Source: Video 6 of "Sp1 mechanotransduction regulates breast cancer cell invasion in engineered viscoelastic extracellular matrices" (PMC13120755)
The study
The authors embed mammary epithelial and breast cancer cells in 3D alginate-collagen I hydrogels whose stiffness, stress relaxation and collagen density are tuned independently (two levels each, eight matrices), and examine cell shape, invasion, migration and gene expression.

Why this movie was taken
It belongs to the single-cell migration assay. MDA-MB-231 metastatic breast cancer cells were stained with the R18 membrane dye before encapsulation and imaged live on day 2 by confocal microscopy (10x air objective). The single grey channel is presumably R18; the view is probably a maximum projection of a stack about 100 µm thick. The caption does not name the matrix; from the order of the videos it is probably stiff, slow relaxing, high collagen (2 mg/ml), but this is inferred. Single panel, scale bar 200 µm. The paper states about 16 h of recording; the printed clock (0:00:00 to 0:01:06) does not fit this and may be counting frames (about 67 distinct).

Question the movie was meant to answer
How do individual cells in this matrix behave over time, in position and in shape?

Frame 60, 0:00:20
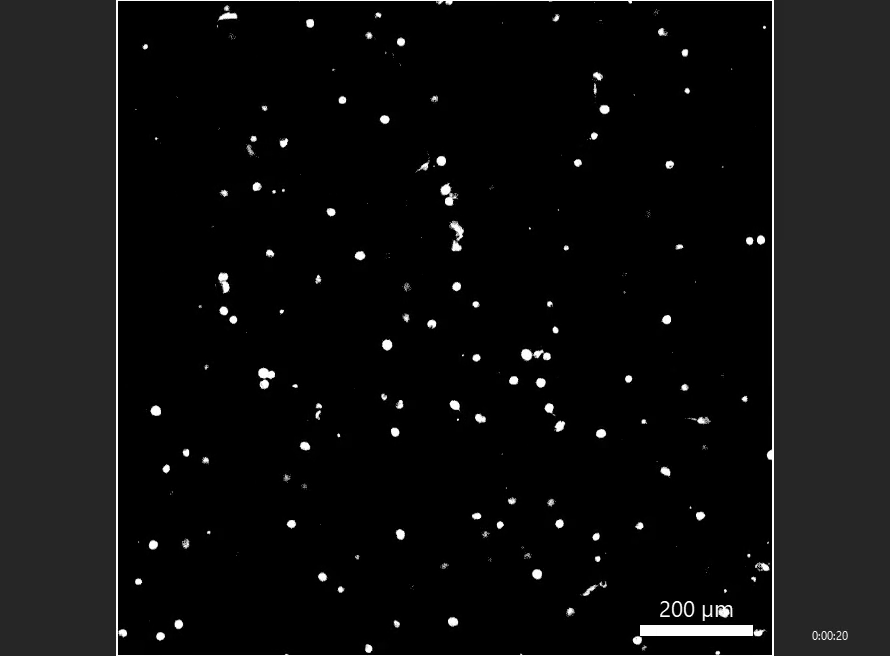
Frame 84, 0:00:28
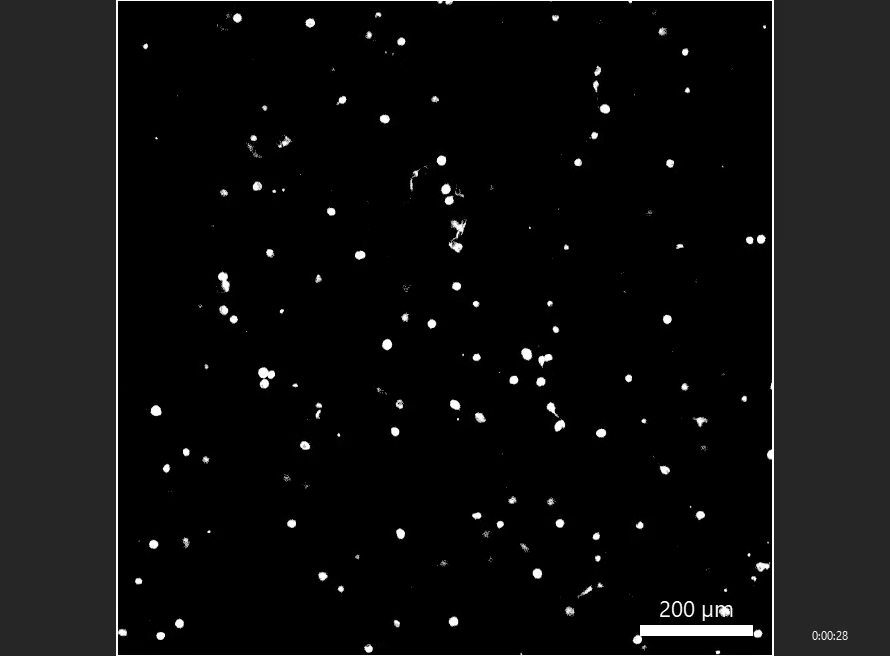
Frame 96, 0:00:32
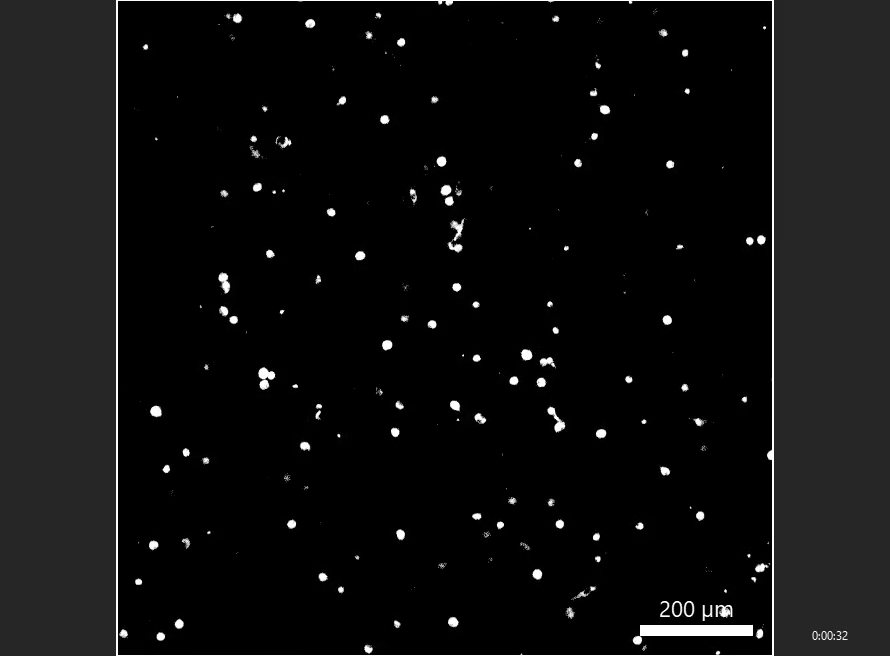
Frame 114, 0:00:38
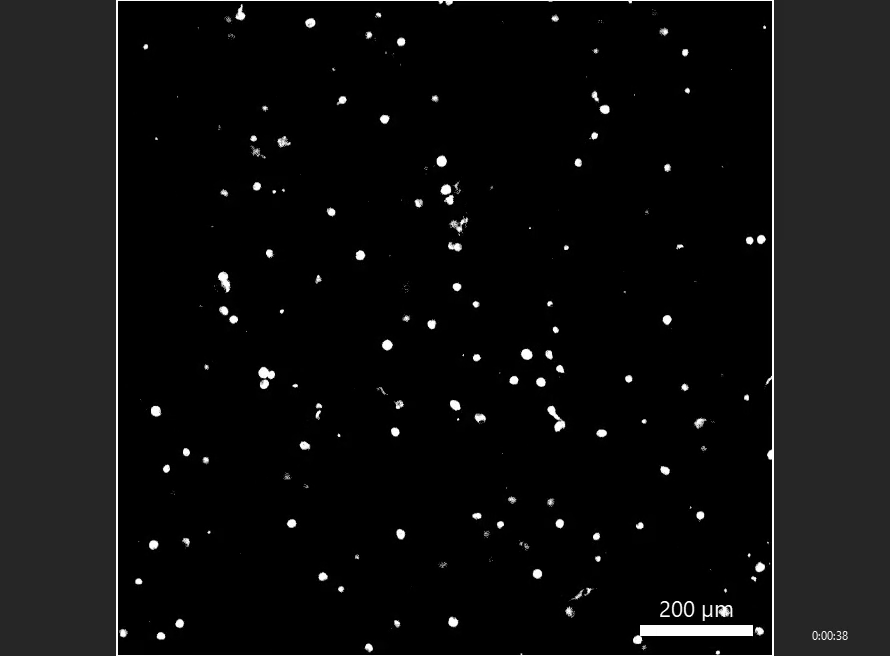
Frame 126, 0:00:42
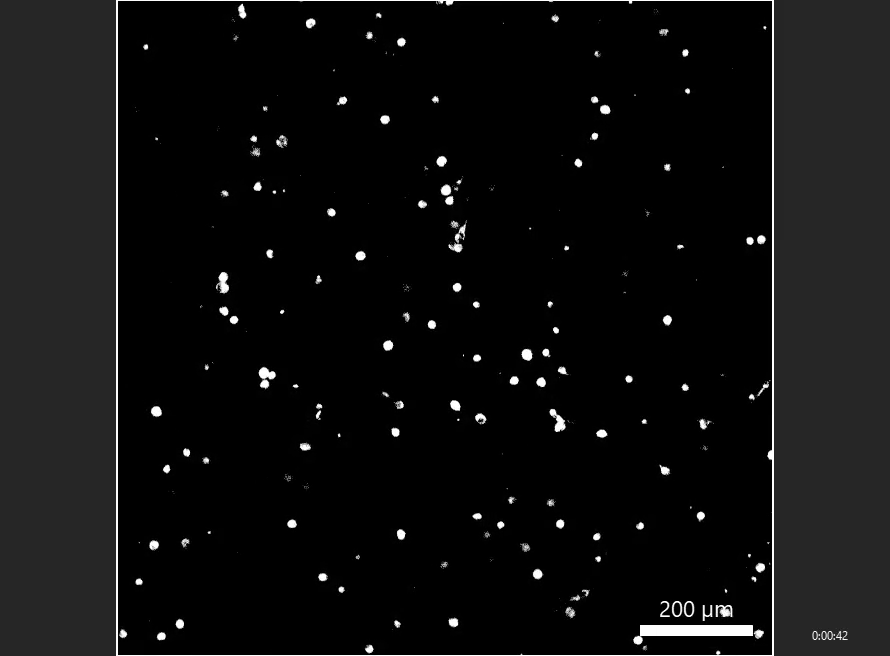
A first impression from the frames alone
A dim, thin cell shuttles out, back and out again along one oblique line. Frames: this small spindle leaves the neighbourhood of a round cell (about 60-79), comes most of the way back (about 114-126), then leaves along nearly the same line and goes farther (130-174), ending roughly 50-60 µm from its start and turning near the end. The notes do not follow it. Established: cells in plastic matrices can open lasting channels. Inference: reversal on one line suggests a reusable channel or aligned collagen bundle, with free polarity reversal inside it. Its low signal would make it easy for automated tracking to miss, so migration could be underestimated.

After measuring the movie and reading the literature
Two cancer cells partly backtrack along their paths
In one movie of breast cancer cells in a gel, 2 of about 14 moving cells turned round and went back over part of the ground they had just crossed, but the movie cannot show whether a passage in the gel guided them.

What cannot be tested comes first. The movie is a maximum projection of one membrane dye, so neither depth nor the gel is visible, and no channel or collagen bundle can be shown. The one population test available came out against a general habit: of 10 two-leg paths in this movie, 1 retraced better than 95% of rotated versions, with a median of 0.58 where chance would give about 0.5.

The event itself is real. One thin cell is present in all 67 distinct images. After drift subtraction it moves out 22 µm (frames 54-78), slips back to 9, goes out to 20, returns to 3 (frame 126), then travels to 63 µm by frame 168 and swings its axis round. There are two returns, not one. The second excursion lies 78% on the pixels of the first, and at frame 126 the spindle occupies its place of frames 12-21.

Whether it follows one line is less clear. The return legs sit 3-6 µm beside the first outward leg, and random rotation matches the overlap in 22%, 7.5% and 1.2% of angles. A spindle that swaps front and rear would do much the same.

The better case is a second cell in the same movie. It crawls about 67 µm along a C-shaped path, turns at frame 126, and climbs back over its lower two thirds with a median offset of 3.0 µm, against 43.6 µm for rotated returns. It then leaves the old path. I noticed it in an automatic scan, so its 2.4% is not an independent test. Two of about 14 moving cells is the whole count.

In four other movies I confirmed no retraced track by eye. Automatic candidates numbered 6 of 35, 6 of 42, 4 of 6 and 0 of 0; these are uncurated, and one earlier candidate was a mix-up of neighbours.

The reader's worry about tracking is half answered. The cell is bright enough to detect, but my own simple linker broke both cells' tracks. What the authors' software did is unknown.

The source paper gives trajectories only for low-collagen gels and pooled speeds for all; I found no mention of reversal. The ingredients are known: lasting channels in alginate gels (PMC6175826), reversals in fabricated tracks (PMC10729874), and re-running of visited ground on micropatterns (PMC8257581). What remains is two examples in an unpatterned 3D gel. I put local guidance at about even odds with a plain polarity flip. Depth-resolved tracking with collagen reflectance and labelled alginate would decide.

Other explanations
1. Polarity flip of an elongated cell with no lasting track (about 0.4). For: the target's reversals are one body length or so, with chance overlap 7.5-22% for two of three; no movie-wide retracing. Against: the second cell's curved path; the target's return to its earlier spot.
2. Protrusion and retraction around an anchored body, early legs only (about 0.08). For: spindle 12-27 µm, excursions 11-22 µm. Against: the whole footprint moves; the third leg exceeds 60 µm.
3. Outward and return paths at different depths. Not testable in a projection; about 0.2 for some depth difference, and compatible with 1.
4. Two different cells (under 0.03): one object in all 67 images.
5. Drift, repeated frames or display artefact (under 0.02): checks.

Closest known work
Nearest: PMC6175826 (passages opened): MDA-MB-231 in alginate-rBM gels open lasting channels, 2-3 µm wide at the base and sometimes over 50 µm long. Same cell line and gel family, and the channels are imaged. Differs: basement-membrane ligand, high plasticity, EGF; passages read do not describe re-entry of a channel.
PMC8257581 (passages opened): cells reverse at the edge of visited ground, re-run it and extend it, through long-lived footprints. Same pattern; differs: MDCK on 1D/2D micropatterns, many cells, tested on conditioned substrates.
PMC10729874 (passages opened): counts reversals over 10 µm of MDA-MB-231 in fabricated collagen microtracks. Differs: tracks are preformed.
PMC6324209 (passages opened): anomalous-diffusion models; no retracing found in passages read.
PMC9110550 (abstract opening only): invasion through collagen channels.
Left as new: two examples of partial retracing in an unpatterned 3D alginate-collagen gel, without a mechanism.

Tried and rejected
Low signal hiding the cell: detection is not the problem (threshold 20 finds it in 67 of 67 images, 60 in 64 of 67; 150 in only 24). But tracking can fail: my simple linker merged it with its neighbour at f21-45 under one setting, and under another its listed track ended at f165 and the second cell's at f141. The authors' Imaris settings and tracks were not available, so underestimated migration is untested.
Retracing as a common behaviour: not supported in this movie (1 of 10). First out-and-back counts (angle under 60 deg: 5 of 12 movers in this movie, 18 of 41, 12 of 58, 6 of 16, 0 of 2 in Videos 2, 4, 8, 5) are not used as rates; the target was missing from that list.
Video 5 as a negative control: weak, since almost nothing moves there.
Field-wide dye fading: bright static cells were stable, two dim ones faded; the target's dimness may be spreading, depth or fading.

